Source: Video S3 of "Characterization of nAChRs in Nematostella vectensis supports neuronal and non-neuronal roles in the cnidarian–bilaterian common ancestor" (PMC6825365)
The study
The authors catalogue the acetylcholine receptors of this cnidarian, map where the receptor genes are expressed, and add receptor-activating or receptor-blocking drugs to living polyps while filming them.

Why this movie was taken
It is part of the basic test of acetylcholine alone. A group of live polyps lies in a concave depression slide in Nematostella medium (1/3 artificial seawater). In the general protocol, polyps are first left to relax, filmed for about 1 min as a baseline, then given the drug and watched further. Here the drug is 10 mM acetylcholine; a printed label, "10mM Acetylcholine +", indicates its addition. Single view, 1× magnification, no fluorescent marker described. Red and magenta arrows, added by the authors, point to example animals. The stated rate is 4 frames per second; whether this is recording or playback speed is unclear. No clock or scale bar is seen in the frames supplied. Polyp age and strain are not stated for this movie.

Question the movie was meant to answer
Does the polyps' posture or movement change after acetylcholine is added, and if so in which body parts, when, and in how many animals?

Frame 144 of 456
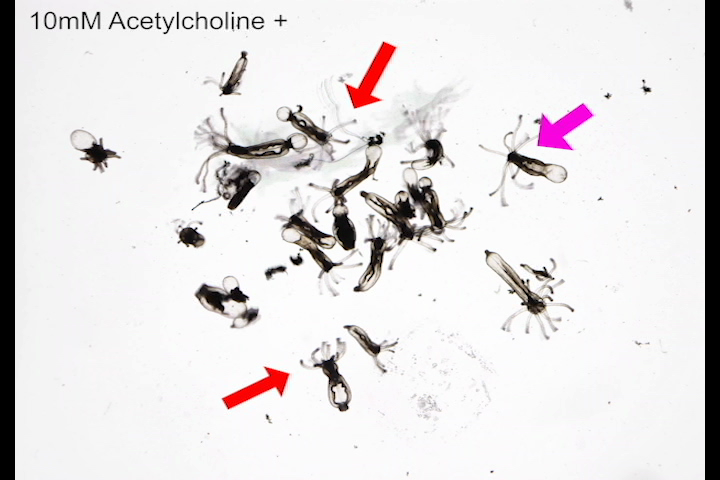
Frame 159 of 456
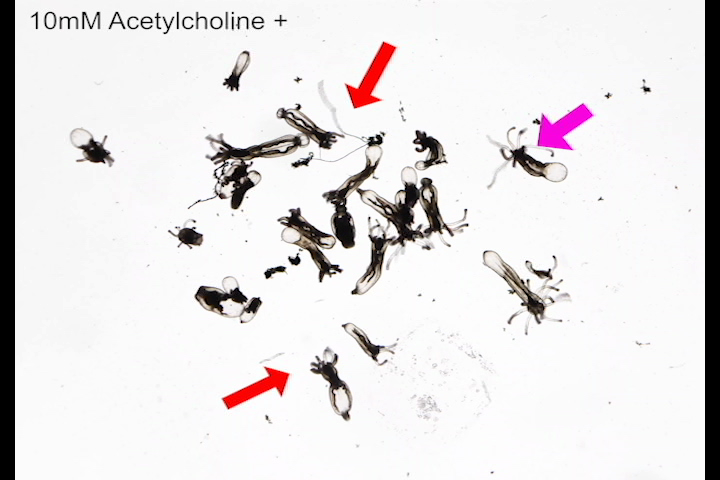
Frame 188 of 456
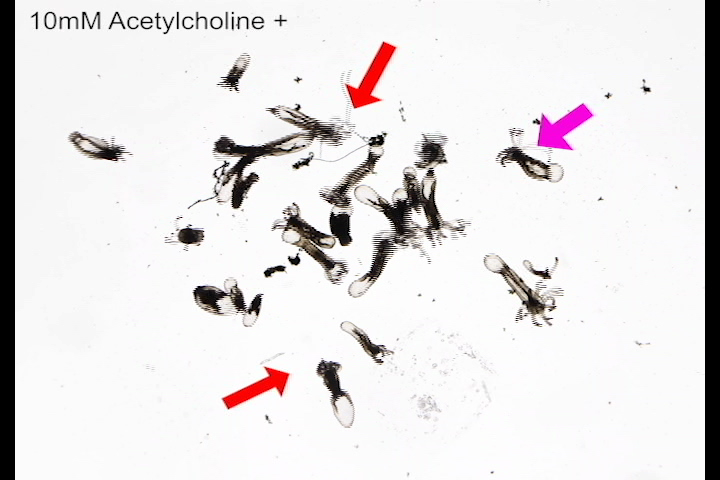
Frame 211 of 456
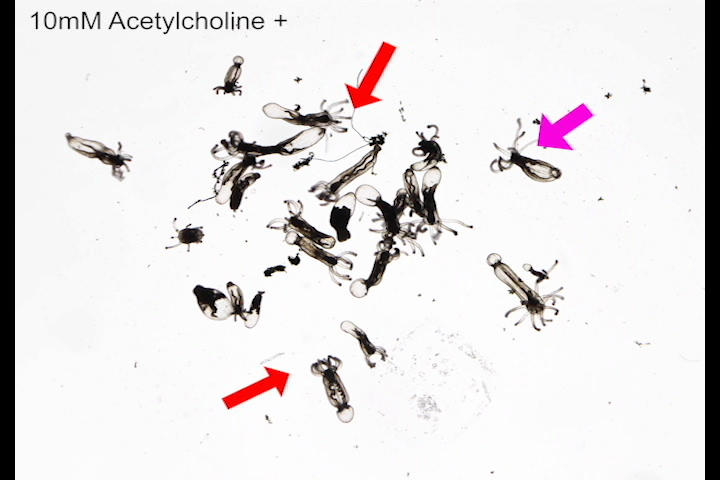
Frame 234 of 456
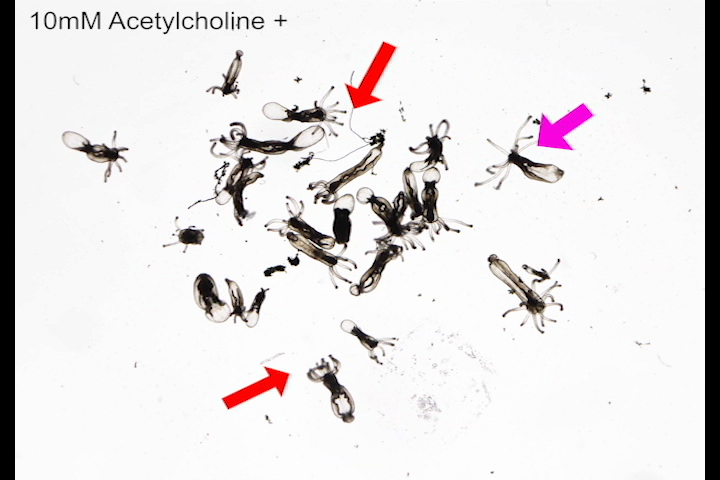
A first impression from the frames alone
Acetylcholine tentacle contraction is temporary without visible washout. Crowns shorten into dark stubs by about frames 156-188, loosen by 208-234, and most that can be judged are long again by about 324-354. Nothing in the frames indicates drug removal. Established: nicotinic receptors can desensitise and cholinesterases break down acetylcholine. Inference: either could end the contraction here, as could dilution by mixing or muscle fatigue.

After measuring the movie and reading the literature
Acetylcholine shortens anemone tentacles only briefly
After acetylcholine was added, all 14 anemones that could be followed by eye shortened at least some tentacles and then lengthened them again within the clip; the source paper already reports this and presumes, without a direct test, that enzymes destroy the acetylcholine.

What is not tested comes first: nothing in these movies blocks cholinesterase, repeats the dose or measures acetylcholine in the bath, so why the tentacles re-lengthen remains an inference.

What is seen is clear. After acetylcholine is added, the young anemones shorten their tentacles into dark stubs and then lengthen them again. I could follow 14 crowns by eye. All 14 shortened, 11 in nearly all tentacles and 3 only partly, and all 14 were long or lengthening by frames 304-454. The field-wide index of thin structures falls from about 1.0 to 0.58 at frame 169 and returns to about 1.0 by 304. That index overstates the start of the response, because one long-tentacled polyp left its place when the liquid arrived. In the lower-right animal's box the index did not fall, although the crown looks partly shortened. The other five boxed animals fell and recovered.

The other movies sharpen this. In the 10x acetylcholine movie, 3 of 3 followable tentacles of one animal shortened and re-lengthened, incompletely by the end. With nicotine, 0 of 8 animals re-lengthened, and the index ended near 0.15 of baseline. In growth medium the field index only dips briefly, but 1 of 4 boxed animals contracted and re-extended with no drug. A temporary contraction in one animal is therefore not specific to acetylcholine; the group response is.

The likeliest cause is breakdown of acetylcholine, at about 55%. Cholinesterase splits acetylcholine but not nicotine (established), and the nicotine contraction lasts. The contrast is weaker than it looks: it rests on one movie per drug, nicotine enters cells and contracts the whole body, and nicotine works at half the dose while acetylcholine largely does not. Modest dilution would therefore release acetylcholine-treated animals first, so I keep dilution at about 22%. Desensitisation, which in muscle cells proceeds while acetylcholine is present, stays at about 15%.

None of the biology is new. The source paper says tentacles relax after contracting, cites this movie, shows relaxed animals in Figs 1G and 4F, proposes acetylcholinesterase, and reports that nicotine-treated animals do not relax. What is left is a count and a time course not plotted in the figures opened, and the reminder that dilution was not excluded. Interest is low.

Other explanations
1) Dilution as the drop spreads (about 22%). For: about 18% of animals respond at 5 mM and 88% at 10 mM acetylcholine (Fig. 1), so two-fold dilution could suffice; nicotine still works at 5 mM (100%) and 2.5 mM (54%), so it would outlast the same dilution; one nicotine animal reacted only at about frame 408, consistent with slow mixing. Against: nothing direct; whether 10 mM is the final bath concentration is not stated in the passages read. Concentration was not measured. 2) Receptor desensitisation (about 15%). For: nicotinic currents decline while acetylcholine is present, on scales from milliseconds to minutes (PMC8366537, muscle cells). Against: nicotine normally desensitises these receptors too, yet contraction lasted; agonist-specific desensitisation is not excluded. 3) Muscle fatigue (about 4%). Against: nicotine-held contraction. 4) Mechanical startle from adding liquid (about 4% for the group). For: 1 of 4 boxed medium-only polyps fell to 0.29 and was at 1.34 by frame 252, and liquid addition visibly displaced animals in the main movie. Against: the control field index shows only one brief dip to about 0.85, and the marked control animal pulled in body and tentacles together. 5) Drug removal or splice: no later jump in brightness or picture difference after the step at addition and no washout in the Methods passages read.

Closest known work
PMC6825365 (source paper; opened, passages read) is the nearest: same movie, same relaxation, same cholinesterase explanation, same nicotine contrast. Left over here: a time course and a count of recovering crowns, plus the dilution argument, which the passages read do not discuss. PMC8366537 (opened, passages read): nicotinic currents in mouse muscle cells decline while acetylcholine remains; same receptor family, but no anemone, no tentacles. PMC4193815 (not opened; abstract only): snail tentacle-muscle contraction through nicotinic receptors; an analogous muscle in another phylum.

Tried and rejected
Group-wide mechanical startle: not favoured, though 1 of 4 boxed control animals did it. Lighting or segmentation: brightness stepped once at addition and then stayed flat through fall and recovery; the same index shows a sustained fall with nicotine and near-flat values in the control. The field index alone as proof of contraction was rejected, because an animal left its place at addition; the claim now rests on followed crowns. Real-time rates were not calculated because the recording interval is uncertain. Recovery order against distance from the drop was not mapped.

